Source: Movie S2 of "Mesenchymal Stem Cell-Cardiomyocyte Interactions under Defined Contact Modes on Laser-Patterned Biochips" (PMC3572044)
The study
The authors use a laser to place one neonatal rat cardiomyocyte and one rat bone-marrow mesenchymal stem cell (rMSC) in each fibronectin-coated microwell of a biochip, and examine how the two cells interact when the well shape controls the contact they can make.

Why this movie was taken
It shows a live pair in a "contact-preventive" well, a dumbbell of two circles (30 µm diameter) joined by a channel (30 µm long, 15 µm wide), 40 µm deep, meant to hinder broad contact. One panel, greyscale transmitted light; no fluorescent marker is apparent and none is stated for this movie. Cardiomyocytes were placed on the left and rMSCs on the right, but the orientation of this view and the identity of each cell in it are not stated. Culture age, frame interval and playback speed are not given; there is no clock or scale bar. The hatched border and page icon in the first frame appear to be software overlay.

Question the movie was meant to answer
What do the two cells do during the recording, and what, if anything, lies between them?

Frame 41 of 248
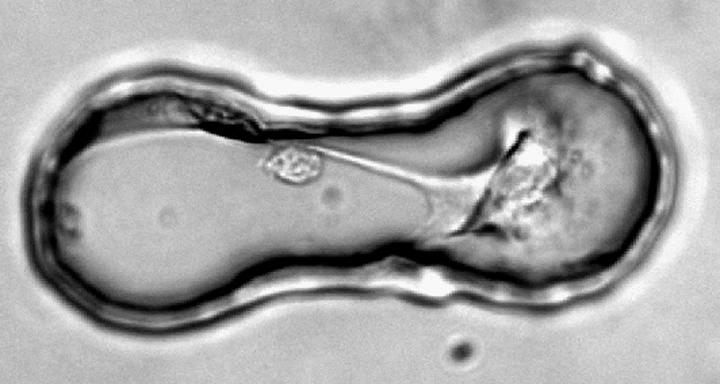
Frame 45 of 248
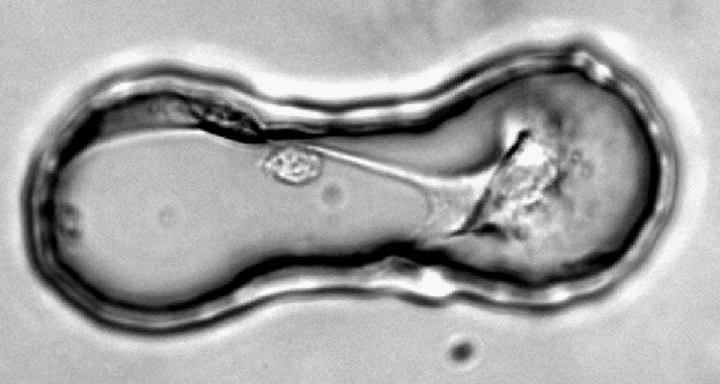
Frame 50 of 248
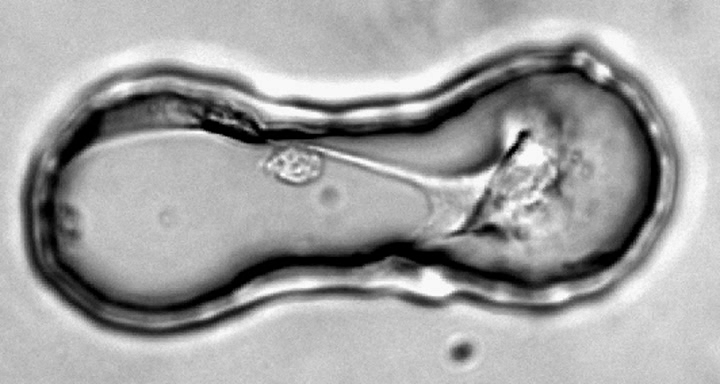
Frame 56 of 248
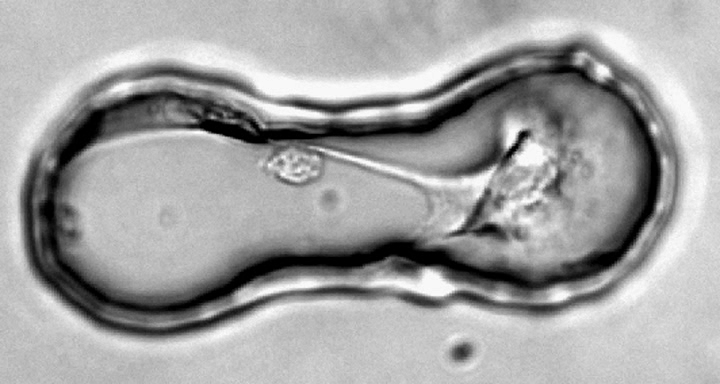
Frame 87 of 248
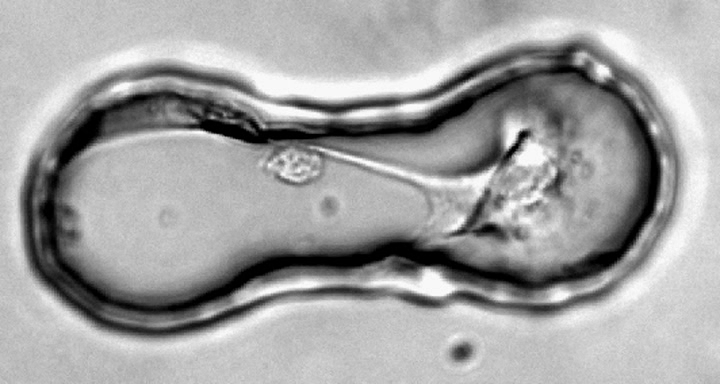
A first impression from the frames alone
A beating cell repeatedly tugs its partner's process across a channel meant to hinder broad contact. Seen and recorded in the notes: in all three beats (about frames 41-52, 106-117 and 217-232) the near part of the process is drawn toward the contracting folds and returns, while the spread cell's body stays still. The process persists through every beat without visible breakage or slack. Inference: the spread cell receives repeated strain through a thin tether even though broad contact is hindered, so this well may not isolate it mechanically. Fusion, touching contact, or a join through the granular body remain possible.

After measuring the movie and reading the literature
Each twitch shifts a cell's thin bridge slightly
In one filmed cell pair, in each of three twitches of one cell, the thin bridge reaching it from the other cell moved by about half a pixel (roughly a tenth of a micrometre or less) and went back; what force this carries, and whether the other cell feels it, was not tested.

What cannot be tested comes first: nothing in this movie cuts, labels or loads the connection, and no unconnected pair is filmed. So the movement below is measured, while its cause is inferred.

The left-hand, wall-hugging cell contracts three times. A thin process from the spread right-hand cell crosses the channel to a granular body beside the contracting folds. Does the process move with the beats? In this one pair it does, in 3 of 3 beats. After removing repeated frames (94 distinct images), the granular body moves about 1.0 px toward the folds each time. Five of six process segments move 0.25-0.78 px the same way in every beat, beyond all sham windows (15 of 15). The sixth fails in two of three beats, once with the wrong sign. The sham windows overlap, so they are a guide rather than a formal probability. The sign survives changes of baseline and smoothing outside that sixth segment. Freezing the region beyond the granular body removes the signal, and an injected shift is recovered, so halos, tracking leakage and stage drift do not explain it.

Several results count against a simple story. The sideways shift is 0.20-0.27 px in beats 1 and 3 along most of the process but nearly absent in beat 2. Displacement does not fall consistently along the process, so stretch is not shown; nor is it only the near part that moves. The spread cell's body is still in beats 1 and 2 but shifts about 0.2 px in beat 3, in time with the beat, and part of that could be residual picture motion. At the nominal well size, the process movement is only about 0.04-0.12 um.

A passive pull through a physical join is the best explanation, about 80%. Fluid drag is not supported, as the drifting dot moved toward the folds in none of three beats, but that dot is too noisy to exclude it. Whether the process touches, adheres, fuses or sticks through the granular body, and which cell owns it, is unknown; cardiomyocytes in these wells also make long extensions.

The source paper reports a beating cardiomyocyte joined by an rMSC nanotube and cites this movie. Its text passages, Figures 1-7, S1 and S2 show no beat-driven displacement. Movie S1 cannot test it. Tension between myocytes and myofibroblasts is already known, as cited in PMC4632504, and nanotubes are known to be elastic. What is left as new is modest: a measured, beat-locked shift of one thin process in one well.

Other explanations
1. Tracking leakage or halo change from folds or granular body: about 3%. Tested: freezing control leaves <=0.16 px along, <=0.07 px across.
2. Stage or screen-capture motion: about 2% for the process (walls and debris within 0.05 px). A larger possibility, roughly 20%, for the 0.2 px body shift in beat 3 alone.
3. Fluid drag without a join: about 5%. Tested weakly: the dark dot in the channel moved +0.86, +0.77, -0.05 px in x in the three beats, so 0 of 3 clearly toward the folds, but all within its sham range (max 1.17 px). This does not support drag and cannot exclude it.
4. Granular body moves and the process merely rests on or sticks to it: about 10%; not separable here and itself an indirect contact.
5. Process belongs to the beating cell, or the two are fused or one cell: 10-15%, as a question of ownership that overlaps with the best explanation. For: cardiomyocytes extend filopodium-like structures (Fig 6C, F) and can span a dumbbell (Fig S1A-D). Against: process widens into a fan on the right-hand cell; authors call it rMSC-derived.
6. The process contracts by itself: about 3%. No consistent internal gradient, but the gradient is too noisy to exclude it.

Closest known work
Nearest opened: PMC3572044 (source). Same pair: beating cell plus connecting nanotube reported. New here: the displacement of that process with each beat, measured in 3 of 3 beats.
PMC4632504 (opened by search passages): fibroblast-cardiomyocyte co-cultures; it cites Thompson et al. 2011 for tension between myocytes and myofibroblasts activating mechanosensitive channels and impairing conduction. Same: mechanical load between a beating and a non-beating cell. Differs: co-cultures, not one thin process across a channel. Thompson 2011 itself (PMC3176459) could not be opened.
PMC3123623 (opened by passages): cardiomyocytes linked through single fibroblasts on a chip, with cell displacement measured optically; neighbour stretch offered as a possible factor. Differs: subject is synchrony, not displacement of a process.
PMC9551289 (opened by passages): HEK nanotubes are elastic under applied load. Differs: no beating cell.
PMC5833423 and PMC3319595: seen as search results only, not opened; mitochondria in cardiomyocyte-myofibroblast nanotubes, and device-imposed cyclic strain on rat MSCs.

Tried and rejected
Whole-region difference traces: no clear process signal, too coarse.
x/y tracking without local baselines: process sign consistent, but drift inflated the noise.
Polynomial baseline with random-frame freezing: controls were contaminated by slow drift, giving apparent shifts up to 0.45 px in the frozen control; replaced by local baselines.
Phase correlation and dense flow on the folds: low amplitudes in saturated dark bands, not used.
Dot as flow meter: too noisy.
Gradient along the process as a strain measure: sign differs between beats, so no strain value is claimed.
My earlier wording that the process follows the granular body 'exactly' in sideways motion, and that motion fades out before the body, is withdrawn: beat 2 differs in sign and the body shifts in beat 3.

